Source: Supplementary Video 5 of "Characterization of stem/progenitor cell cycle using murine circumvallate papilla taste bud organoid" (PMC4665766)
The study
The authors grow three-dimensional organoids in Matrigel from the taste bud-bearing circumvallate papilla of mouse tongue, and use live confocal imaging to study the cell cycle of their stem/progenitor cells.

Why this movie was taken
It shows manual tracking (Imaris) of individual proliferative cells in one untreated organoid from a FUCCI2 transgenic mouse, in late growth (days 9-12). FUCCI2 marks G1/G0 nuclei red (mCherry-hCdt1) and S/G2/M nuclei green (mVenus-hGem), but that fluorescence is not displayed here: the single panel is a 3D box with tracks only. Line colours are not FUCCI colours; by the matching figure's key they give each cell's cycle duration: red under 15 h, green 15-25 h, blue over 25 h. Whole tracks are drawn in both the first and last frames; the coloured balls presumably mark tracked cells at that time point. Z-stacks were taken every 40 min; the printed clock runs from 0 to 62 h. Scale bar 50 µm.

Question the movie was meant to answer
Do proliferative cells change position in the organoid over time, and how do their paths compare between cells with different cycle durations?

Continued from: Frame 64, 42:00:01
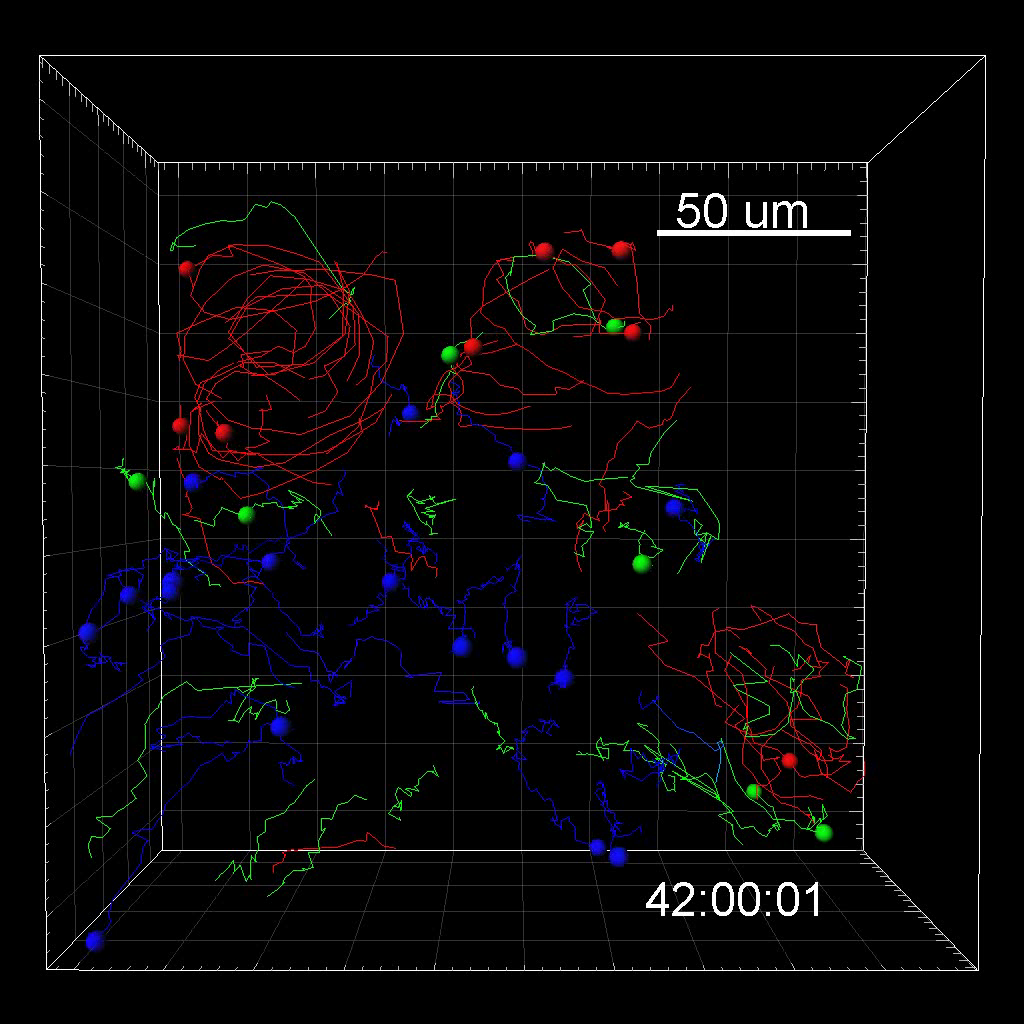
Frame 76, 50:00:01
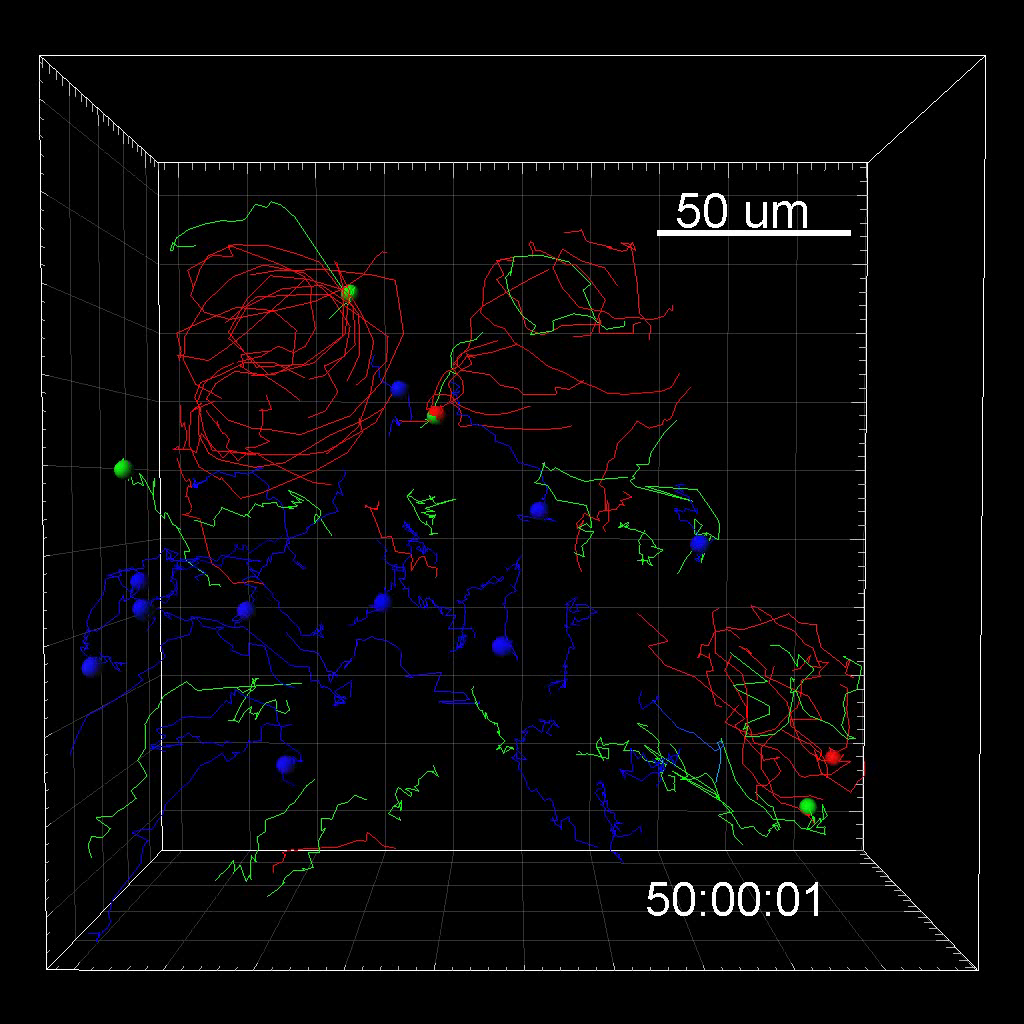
Circulation appears to subside in the original nest. Its last two lower short-cycle progenitors creep only about 6-8 µm before tracking ends, and a 15-25 h cell first followed at 45:20 on the ascending flank rises about 10 µm by 48:00 and then stalls, where earlier cells climbed about 10 µm per hour. Coordinated crawling may have weakened, or this cell may sit outside the moving layer.

In the upper loop, one cell crosses the top leftward by about 15 µm before tracks end there by 47:20. The mixed-class pair still descends together, but only about 16-19 µm in eight hours. In the opposite cluster, a short-cycle cell runs rightward along the bottom and turns slightly upward, modestly supporting counterclockwise turning.

Most long-cycle progenitors shift 5-14 µm, narrowing the mobility gap.

Markers halve from 32 to 16. Measuring a cycle requires the whole cycle within the recording, so late-born cells are probably excluded and the count alone cannot show falling proliferation. The companion FUCCI2 recording of this organoid does show it: hGem-positive nuclei fill roughly 40% of the labelled area in the first hours but only about 2% by now.

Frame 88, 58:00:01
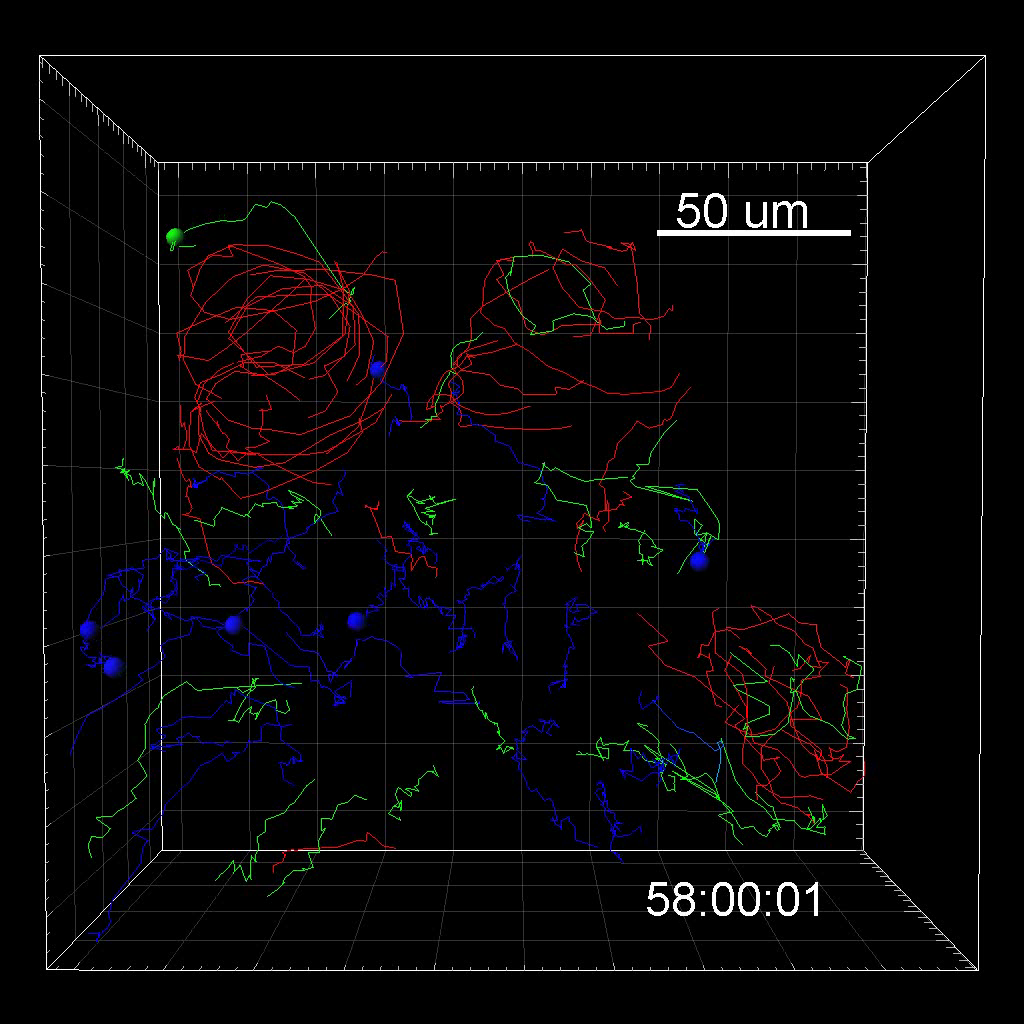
The original nest is still turning counterclockwise: the 15-25 h progenitor that had stalled on its ascending flank crosses over the top, about 47 µm leftward in eight hours. It covers roughly 24 µm by 51:20, then only 4-8 µm per 80 minutes. My earlier suggestion that circulation was subsiding was therefore premature; the cell was probably held up, then pulled into an outer stream.

The mixed-class pair in the neighbouring region parts by 54:00 as the short-cycle cell runs about 8 µm ahead, and both tracks end by 55:20. Their cycle lengths may thus straddle the 15 h cutoff narrowly, making sisterhood more plausible than I implied.

Long-cycle progenitors mostly shift 4-8 µm. On the outer flank beneath the nest, one moves outward and down by about 11 µm after 54:00 while its neighbour moves inward by about 6 µm, possibly local turning or simple sliding.

Tracks in the opposite cluster end by 52:40, leaving its rotation unresolved. Markers fall from 16 to seven, too few to judge tissue-wide motion.

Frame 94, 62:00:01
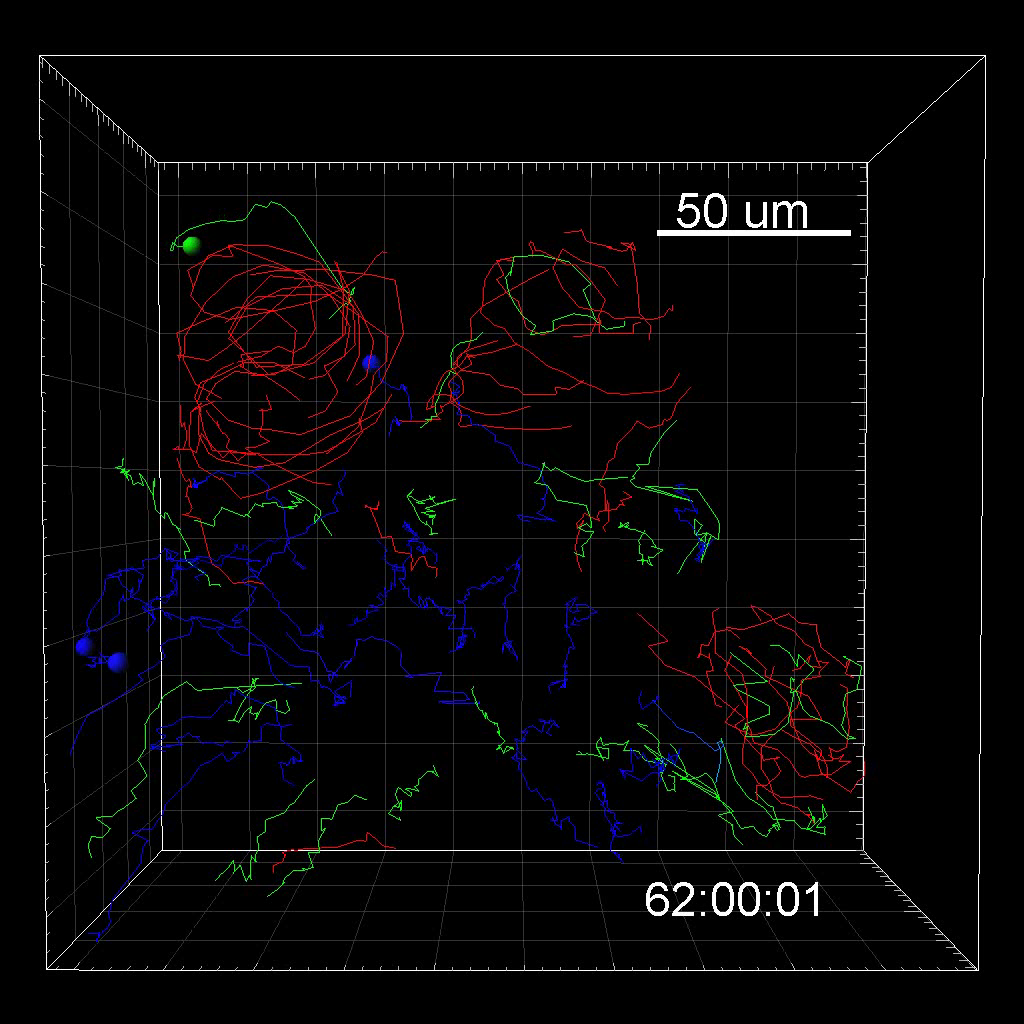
The last tracked progenitors barely move, and circulation in the original nest is no longer evident. The 15-25 h cell that crossed its top wavers within about 3 µm, then shifts about 5 µm back inward by 62:00 instead of descending with the counterclockwise flow. This weakens my last claim that the nest was still turning. The flow may have stopped, or the cell may have slipped out of it. A long-cycle cell on the ascending flank rises only about 2 µm.

On the outer flank, one long-cycle cell moves about 4 µm downward and its neighbour about 2 µm inward, too little to show local turning. Three long-cycle tracks end by 61:20 with no visible pairs, but in the companion FUCCI2 recording hGem disappears at two of these endpoints, as expected at division.

Overall, progenitors do change position: short-cycle cells mostly follow sweeping loops and long-cycle cells slower, jagged paths. Because the loops lie on the organoid's buds, where 15-25 h cells also circulated, and long-cycle cells sometimes travelled far, local collective movement probably matters alongside, or instead of, cycle length.

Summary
This taste organoid is an epithelium of stem/progenitor cells that divide while rearranging. The companion FUCCI2 recording of the same organoid shows a main body with rounded buds on its margin, and the three looped regions lie on three of these buds. Only three tracked cells are marked at 0:00, and those followed move locally for eight hours. By 16:00, with 37 marked, short-cycle progenitors are circulating in one bud. By 20:40 they occupy every side of it and move counterclockwise, too coordinated in opposing directions for uniform drift; until about 30:00 the pace is roughly one turn in 9-17 h, and after about 33:00 it becomes patchy. A neighbouring bud gains a return stream by 30:00 and turns the same way through about 42:00. A third, on the opposite flank, turns only slowly, clockwise at 16:00-18:00 and counterclockwise from about 23:00 to 30:00. Coordinated crawling by adherent cells probably drives the flow; related rotations are known in mammary acini, and in models motile, cohesive, confined cells rotate together (PMC4686989). The movie shows no adhesion or force. A few single markers become pairs as divisions would produce, but many new markers are simply newly tracked cells. Long-cycle progenitors mostly move in small, jagged steps, but some travel far by 39:20. By 62:00 four cells remain, nearly still. Falling marker numbers alone do not show declining proliferation, but the companion recording does: hGem-positive nuclei fall from roughly 40% of labelled nuclear area to about 2-3% by 35:00 while the organoid widens from about 180 to 260 µm.

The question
The movie answers this partly. Proliferative cells clearly change position: many travel tens of micrometres, as the whole tracks at 0:00 and 62:00 show. Paths also differ by class. Cells cycling in under 15 h mostly follow wide loops (20:40, 28:00, 39:20), cells over 25 h mostly make slower, jagged paths, and the 15-25 h class does both. Whether cycle length causes this remains open, because about three quarters of short-cycle positions lie on the looped buds and under a tenth of long-cycle ones do. A 15-25 h cell circulates in the upper loop (28:00-35:20), short-cycle cells outside the loops are slower than those inside (about 3.6 against 5.7 µm per hour along their paths), and long-cycle cells sometimes travel far (39:20). One manually tracked organoid, sampled only in part and viewed in projection, cannot separate cycle length from location.

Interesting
First, two neighbouring buds turn in the same apparent direction, and the third reverses. I am confident of the two rotations and that they belong to separate buds, which the companion recording also shows turning; the slow reversal is less certain, and true handedness is untested. Modelling suggests that synchronous divisions can reverse such rotation (PMC4686989), but nothing here shows that they did. Many organoids would test handedness; blocking Rac or β1-integrin would test crawling.

Second, fast cycling and circulation occur together in the buds. A bud niche may promote both, or movement may influence proliferation. The clustering is clear; causation is a guess. One could stop rotation and measure FUCCI2 cycle length, then slow the cycle and measure rotation.

Third, neighbours disperse unevenly: one presumed sister pair in the nest parts to about 30 µm between 16:40 and 18:00, while several close long-cycle cells stay within about 5-12 µm for hours. Flow may mix clones. My confidence is moderate for the nest pair and low for the others, whose kinship is not shown. Faster imaging of labelled nuclei and multicolour lineage tracing would test it.

